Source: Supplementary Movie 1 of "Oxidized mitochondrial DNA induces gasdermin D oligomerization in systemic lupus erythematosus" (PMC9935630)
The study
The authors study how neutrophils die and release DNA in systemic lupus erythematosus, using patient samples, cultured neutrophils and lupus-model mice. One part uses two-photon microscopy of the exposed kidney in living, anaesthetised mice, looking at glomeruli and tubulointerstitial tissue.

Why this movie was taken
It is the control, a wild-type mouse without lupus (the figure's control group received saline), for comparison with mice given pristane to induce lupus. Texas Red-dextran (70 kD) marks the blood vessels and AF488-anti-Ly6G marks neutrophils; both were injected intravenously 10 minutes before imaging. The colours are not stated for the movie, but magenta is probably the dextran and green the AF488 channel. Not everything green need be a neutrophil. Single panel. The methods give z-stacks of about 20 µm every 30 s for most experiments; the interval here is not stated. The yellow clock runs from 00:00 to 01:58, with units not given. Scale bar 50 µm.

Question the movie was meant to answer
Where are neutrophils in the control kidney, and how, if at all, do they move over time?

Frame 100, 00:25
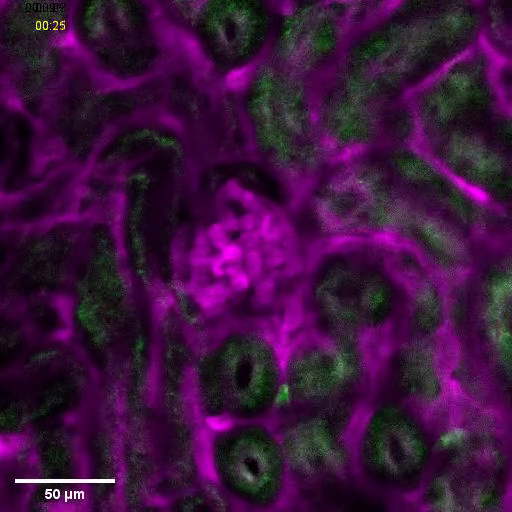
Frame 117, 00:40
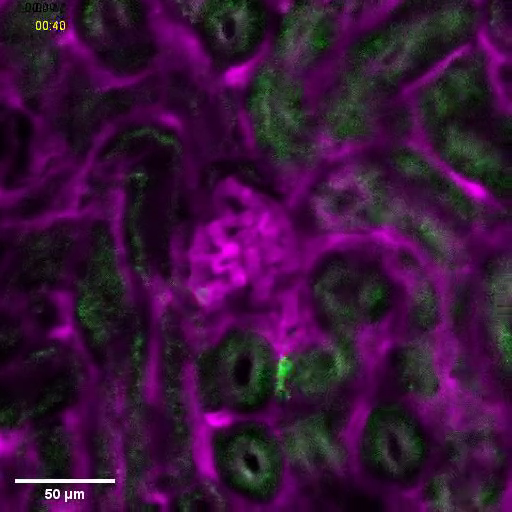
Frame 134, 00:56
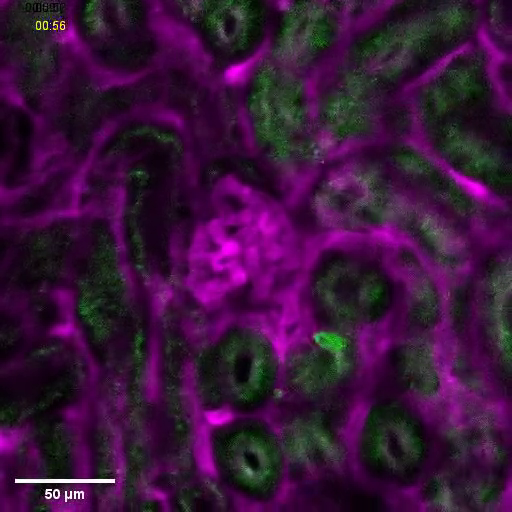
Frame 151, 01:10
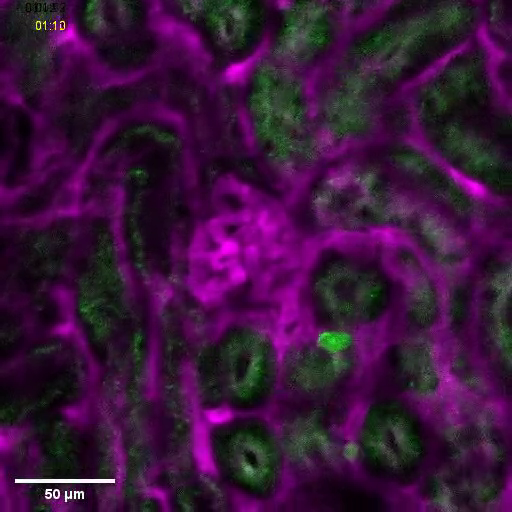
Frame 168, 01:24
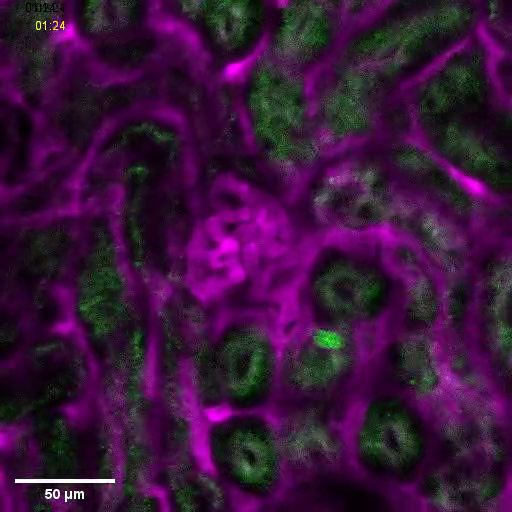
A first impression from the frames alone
One neutrophil stays in the peritubular bed of a healthy kidney for over half the movie, turns a corner, rests while reshaping, then reverses. Frames show: a Ly6G-channel cell appears between tubules at 00:20, stretches toward the glomerulus by 00:40, turns into another gap by 00:53, holds there with shape changes until 01:24, then puts a front back toward the channel it came from at 01:25-01:27 and is last seen about 01:31. Inference on time: 135 frame steps span 118 clock units (about 0.87 unit per step). If the clock is min:s, each step is under 1 s, which fits badly with z-stacks taken about every 30 s. If it is h:min, each step is about 52 s, the roughly 35 µm path takes about 13 min (near 2.7 µm/min, a crawling speed), and the stay is about 70 min. That is much longer than the roughly 3.5 min glomerular stops cited in the summary. A long, tubule-side, reversing stay is not the expected short glomerular surveillance, and could reflect a peritubular adhesive site, contact with a resident macrophage, or a low-flow segment.

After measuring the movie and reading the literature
One neutrophil lingers beside tubules in healthy kidney
In one control mouse kidney, one labelled neutrophil moved along a narrow space between tubules, rested, drew part-way back and vanished, but the movie does not reveal whether this took about one minute or about one hour.

What is missing comes first: there is no metadata for the clock, no vessel-wall label, no z-stack and no second control movie. The duration, the vessel position and the cause therefore cannot be tested here.

Neutrophils in a healthy kidney pause briefly in glomerular capillaries. The first reader saw one that lingered among the tubules instead. The sighting is real, for one cell in one movie. A Ly6G-positive object enters a gap between two tubules at frame 94, stays near there until 115, slides towards the glomerulus, narrows to a spindle, turns and settles by frame 131. It rests until about 166, draws back 7-9 um, becomes thin and two-lobed, and is gone at 176. Net displacement is about 38 um; drift is too small to make this path. Of about seven moving green bodies in the field, six stay less than about 30 frames (a check and viewing).

It probably sits inside a vessel: dextran at the rest site drops from 65-84 to 45-52 and recovers afterwards. Two results weaken the description. The retreat is only to the bend. And shape overlap falls to about 0.4 at three steps while a small Ly6G-positive body remains in the first gap for some 20 frames, so a second cell or an out-of-plane part is possible.

The claim of a 70-minute stay rests wholly on the clock. Without duplicate frames there are about 1.05 units per real frame. Seconds would suit a single-plane scan; minutes would suit published glomerular stops and a z-stack hinted at by Fig. 2a, which shows this field with a third cell that matching movie frames lack. I give hours:minutes 0.55, which is close to undecided. In seconds, the stay is about 71 s and unremarkable.

Movie 2, from pristane mice with the same clock, has three tubule-side bodies bright in 100%, 93% and 76% of frames. Long tubule-side stays thus recur in lupus-model tissue, but the turn and retreat were not seen there, and it cannot replicate a control.

The best explanation is a neutrophil moving stop-and-go through a peritubular capillary; crawling, flow, adhesion and macrophage contact are untested. The paper counts tubulointerstitial neutrophils and prints this cell unarrowed, but the passages, figure and supplementary PDF read do not discuss its movement. Glomerular neutrophil crawling (PMC10909409) and peritubular monocyte crawling with a 9 min dwell (PMC3898614) are already published. What remains is a modest new case of a known kind.

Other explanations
(1) Seconds clock: a neutrophil lodged for about 71 s and moved by flow, peak about 6 um/s; 0.45. Then there is no unusual dwell. (2) Two Ly6G+ bodies in the gap, or a detached tail, 0.3: for, residual body after frame 118 and low overlap; against, visible continuity of the bright body 115-131. A similar small bright remnant at a cell site in Movie 2 (frames 160-208) is followed by a full-size profile, so an out-of-plane cell is more likely than a shed fragment. (3) Specific adhesive site or macrophage contact, 0.1: no marker, n = 1. (4) Focus shift alone: local y drift about 6 px before frame 116, less later; could affect first appearance and final loss, not the lateral path. (5) Extravascular neutrophil, 0.15: dextran displacement argues against, but no wall is marked. (6) Autofluorescence: excluded by movement.

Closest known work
PMC10909409 (opened): untreated mouse glomeruli, anti-Ly6G, about 10 neutrophils per hour adhere, static or crawling, dwell about 3.5 min; same cell and method, other vessel bed. PMC3898614 (opened): steady-state crawling of Ly6Clow monocytes in kidney cortex/peritubular capillaries, mean dwell 9 min; same bed, other cell. PMC4192594 (not opened, abstract start only): neutrophil crawling in capillaries during S. aureus skin infection. PMC10495839 and PMC11710454 (not opened): brain capillary stalling. Left as new: one neutrophil seen doing this in a control peritubular space, without a known time scale. Seven searches found no timed healthy peritubular neutrophil; absence from such a search is weak evidence.

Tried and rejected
Hidden black stamp at the top: two overlapping mm:ss-like stamps, uninformative. Dextran decay as a clock: glomerular signal falls about 8-12%, confounded by focus shift. Automatic event counting: dominated by tubule autofluorescence and compression blocks, not used as a rate. Dextran surge at 177-178 as release of a plug: similar surges near 91, 110 and 128, so plugging of flow is not supported. Other frame intervals: about 10 s (Movie 5) and 13.5 s (Movie 6) by their own stamps, so 30 s is not universal. Figure 2a pristane stamp too small to read.

